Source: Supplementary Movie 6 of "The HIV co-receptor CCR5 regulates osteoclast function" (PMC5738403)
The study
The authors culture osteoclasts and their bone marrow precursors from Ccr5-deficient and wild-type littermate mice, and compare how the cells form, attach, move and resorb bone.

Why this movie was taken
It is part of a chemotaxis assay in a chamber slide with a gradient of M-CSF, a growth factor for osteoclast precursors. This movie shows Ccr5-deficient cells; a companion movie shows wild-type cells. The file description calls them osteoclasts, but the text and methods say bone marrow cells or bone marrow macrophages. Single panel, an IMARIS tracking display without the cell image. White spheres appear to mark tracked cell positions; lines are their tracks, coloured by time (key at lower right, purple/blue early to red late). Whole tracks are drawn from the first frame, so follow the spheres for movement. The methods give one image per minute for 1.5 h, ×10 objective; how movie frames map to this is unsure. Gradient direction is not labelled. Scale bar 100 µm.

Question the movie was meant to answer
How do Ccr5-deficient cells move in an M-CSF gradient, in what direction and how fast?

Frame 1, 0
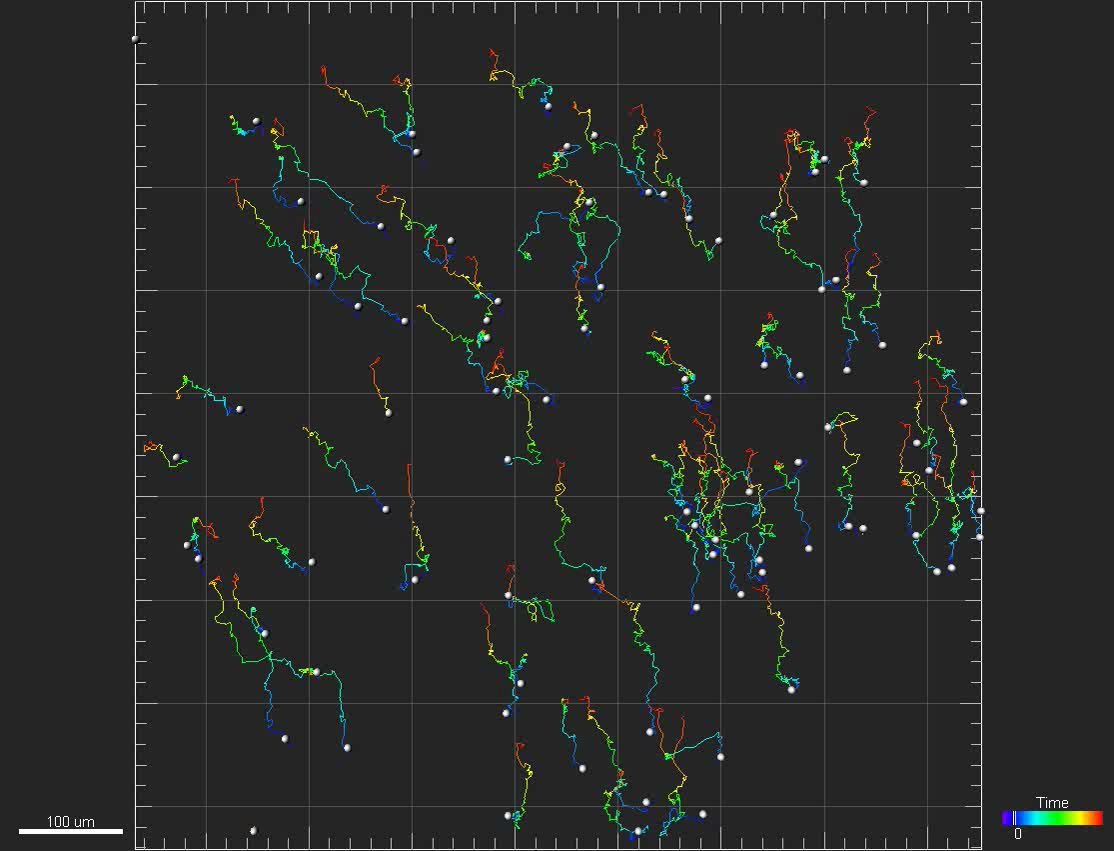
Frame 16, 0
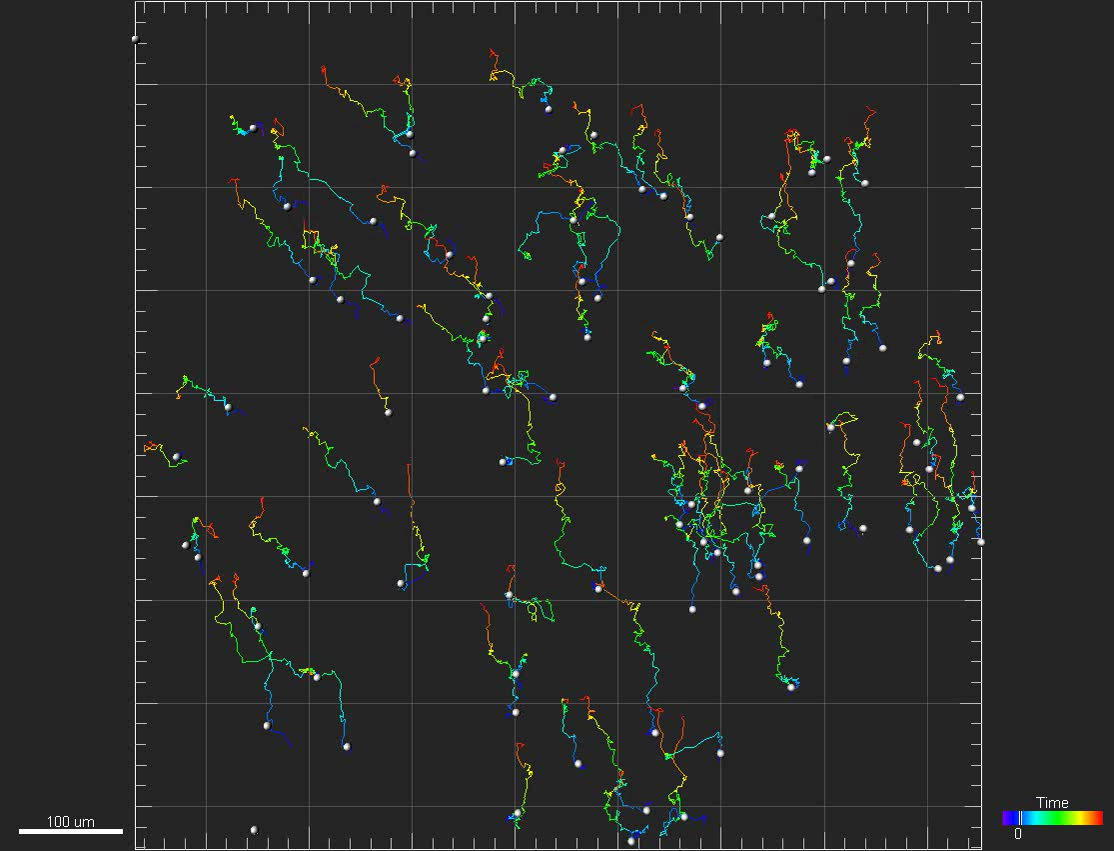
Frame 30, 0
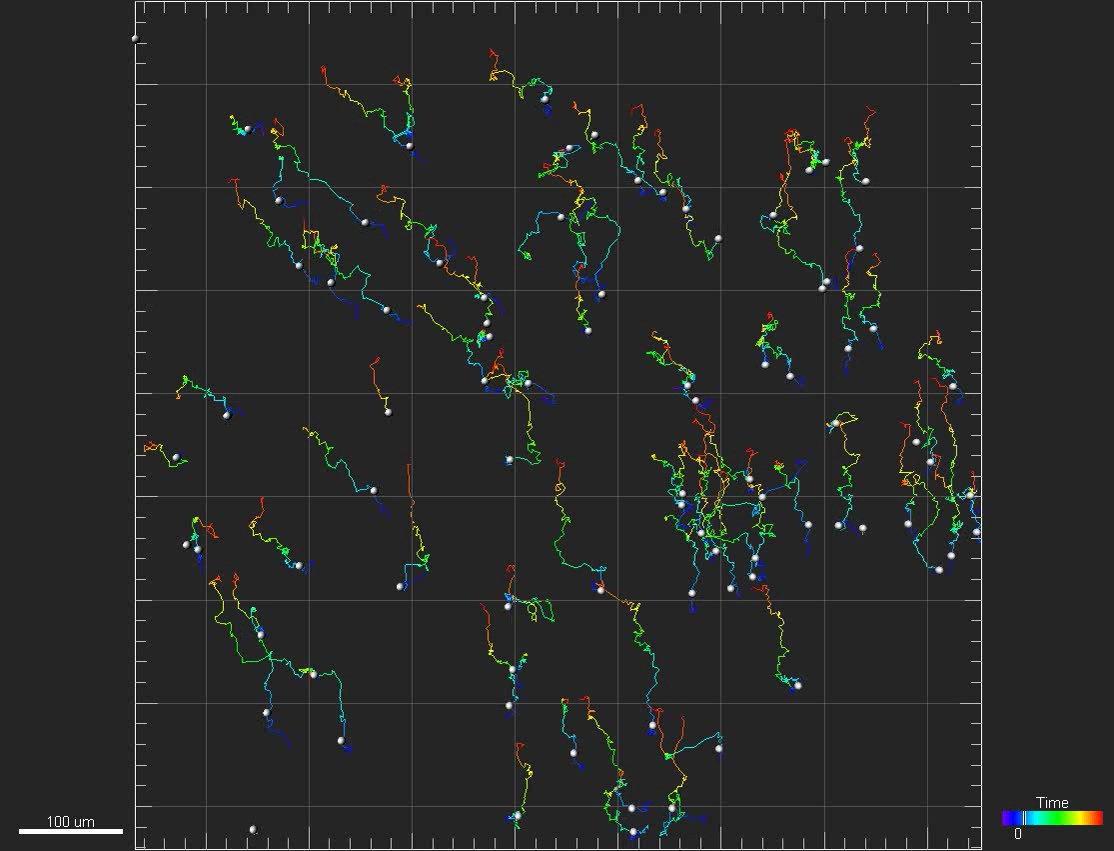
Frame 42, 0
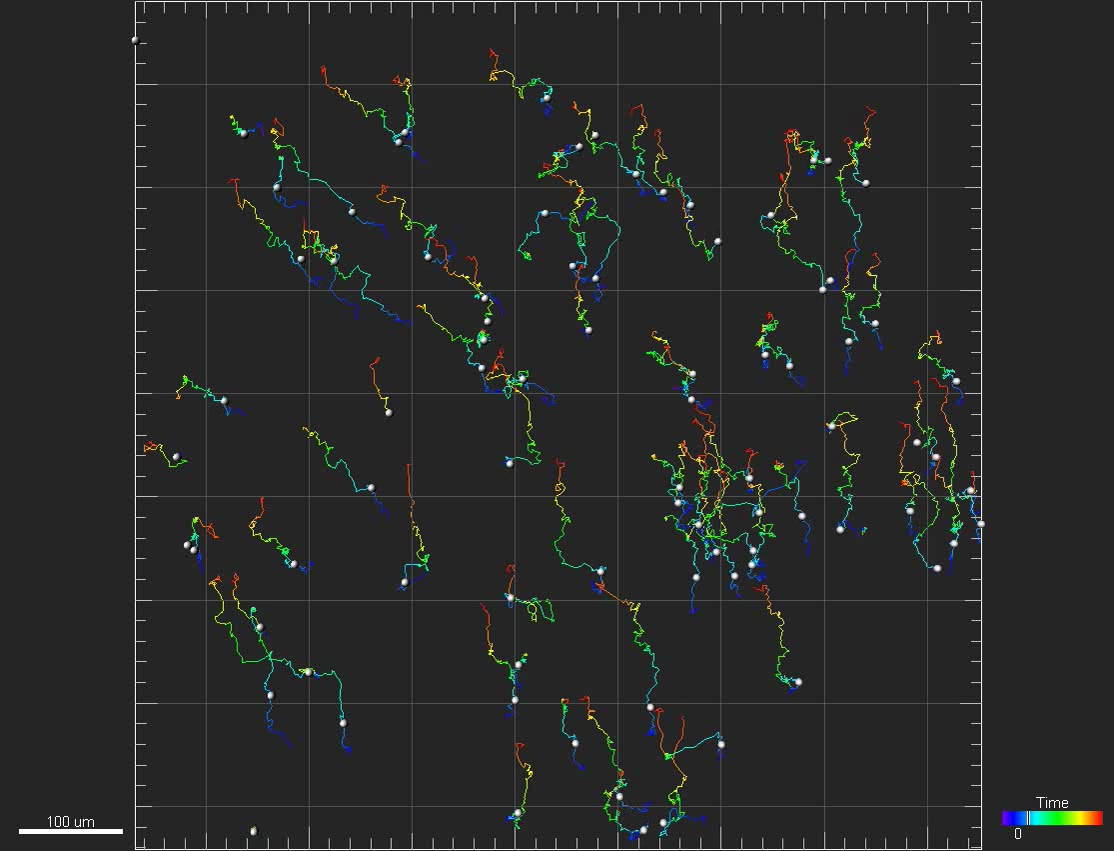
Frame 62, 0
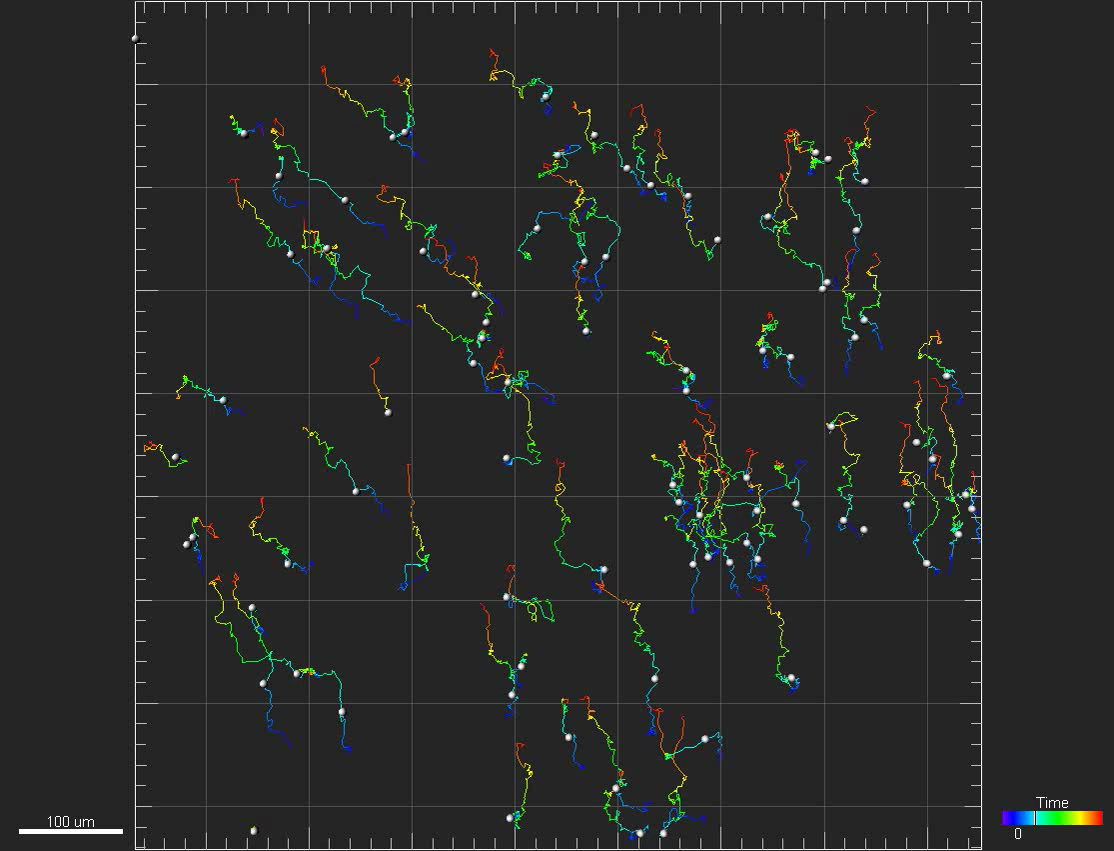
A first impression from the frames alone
Steering, rather than speed, may be what is reduced without CCR5. Moving cells travel about 2.7 µm/min along their zigzag paths but only about 0.9 µm/min net. The earlier measurement of the wild-type companion gave a similar path speed (about 2.6 µm/min), straighter paths (net/path 0.48 against 0.34) and better alignment (0.46 against 0.31). CCR5 is a Gi-coupled chemokine receptor, so the cells might normally use their own CCL3, CCL4 or CCL5 to sharpen an M-CSF response; this is a guess. The synchronous stalls could account for part of the difference.

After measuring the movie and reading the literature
Shared pauses explain much of a steering gap
In one recording, bone-marrow cells without CCR5 took a less direct route towards a growth factor than normal cells in a second recording, but much of the gap comes from times when almost all cells in that one field stopped advancing together, so it does not show that CCR5 helps cells steer.

The decisive test, replicate chambers, cannot be run here: there is one deficient and one wild-type movie. What follows compares two recordings, not two genotypes.

Osteoclast precursors climb an M-CSF gradient as a jittery zigzag with slow upward drift. The first reader saw deficient cells cover as much path as wild-type cells with less net progress, and proposed that CCR5 sharpens steering. The numbers hold: in 77 of 87 deficient and 54 of 62 wild-type cells that moved, path speed was 2.75 and 2.87 µm per step but net/path 0.33 and 0.44. A step is about one minute, inferred from the methods. It is not tracking noise. But "same speed" depends on sampling. Over five or ten steps the deficient cells are slower too, so equal path speed mostly reports shared jitter.

Direction gives mixed evidence. Deficient cells deviate more from their field's mean heading (median 16° against 8°), which favours a steering defect. But that field is tilted and fanned across its width, and relative to neighbours the deviations are close, 12.8° and 11.3°.

Timing differs clearly. The deficient field repeatedly stops advancing as a whole; its mean upward step varies about six times more than shuffled cells allow, while wild type stays within its limit. Opposite halves stall together, and seven immobile spheres do not follow, arguing against stage drift. Of 77 deficient cells, 75 rise faster outside stalls defined on other cells. During stalls, north-west-going cells keep their sideways motion and lose only the upward part. I infer a shared influence along the gradient axis; its nature is untested.

How much do stalls explain? Dropping them at 0.5 µm per step leaves a quarter of the gap (0.424 against 0.443 over all cells, p=0.50). A control with cells desynchronised shows the selection alone does not create this. The answer depends on definition: half remains at 0.3, and about 45% remains if surges are dropped as well. So stalls explain roughly half to three quarters, and a modest residual is possible.

The source paper shows these tracks in Supplementary Fig. 5C and reports comparable migration. Its bars (n=3) put upward displacement no lower in deficient cells and speed not significantly different; transwell counts are equal. Its track selection is unclear. Gene-dependent persistence defects toward CSF-1 are known for Nox2 and WASp.

Verdict: a real difference between two recordings, largely confounded by one field's shared stalls and tilt. A CCR5 steering role is not supported. "Artefact" here refers to reading the comparison as steering; the stalls themselves are real and unexplained.

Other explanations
1. CCR5 loss reduces steering or persistence through missing autocrine CCL3/4/5. For: a deficit of 25-50% of the gap survives some stall definitions; KO is lower in every third of the field (0.31-0.35 vs 0.41-0.48); deviation from own mean 16° vs 8°. Against: deviation from neighbours nearly equal (12.8° vs 11.3°); source replicates show no lower upward displacement; no ligand or antagonist data for this assay. About 9%.
2. CCR5 loss itself causes the synchronous stalls. For: only the KO movie has them. Against: one chamber; the loss is along one axis whatever the cell's heading. About 4%.
3. Static chamber differences (tilt, gradient strength) are the main cause. For: KO tilt and fan; negative KO X displacement also plotted by the authors; a weaker gradient would lower drift without changing jitter. Against: the gap shrinks with stalls removed. About 15%.
4. Stage drift. Against: 7 immobile KO spheres do not follow the common motion (r=-0.16). About 2%.
5. Localisation noise or sampling. Against: MSD shape; the gap persists at 2-10 step sampling. About 2%.
6. Crowding. KO is denser (neighbour 30 vs 50 µm), but isolated KO cells are no straighter (31 cells, 0.31; WT 34 cells, 0.455). About 3%.

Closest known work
Nearest: PMC5738403 (source; passages and figures opened). Same movies, comparable migration toward M-CSF reported. Left over: net/path and the stalls, both from one chamber.
PMC3562318 (passages opened): Nox2-null bone marrow macrophages lose chemotaxis toward CSF-1 with lower speed and persistence. Same cell type and cue, different gene; tracks representative of three experiments.
PMC3261183 (passages opened): WASp-deficient macrophages sense CSF-1 direction but protrusions lack persistence. Different gene and assay.
PMC5931580 (passages opened): CCL4 attracts preosteoclasts in transwells. A CCR5 ligand as attractant, not M-CSF steering.
PMC10681980 (passages opened): CCR5 and centrosome clustering; the passages read have no gradient assay.
Not opened, abstract only: PMC3118187 (the µ-Slide chamber); PMC3547869 (collective oscillation in Dictyostelium chemotaxis).

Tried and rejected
Localisation noise. Stage drift. Coarser sampling (gap persists, but speed then differs too). Crowding. My first wording, that nearly all of the gap is due to stalls, was dropped: it holds only at thresholds of about 0.6 µm/step or more and not when surges are also excluded. The wording that KO headings are no more scattered was also narrowed. The best-half comparison (0.466 vs 0.473) favours the more variable movie and is not relied on. Giving KO cells a constant WT drift restores WT straightness (0.465) but is circular. Removing the fluctuation while keeping the KO mean drift changes nothing (0.336), so lost net advance, not the wobble, matters.

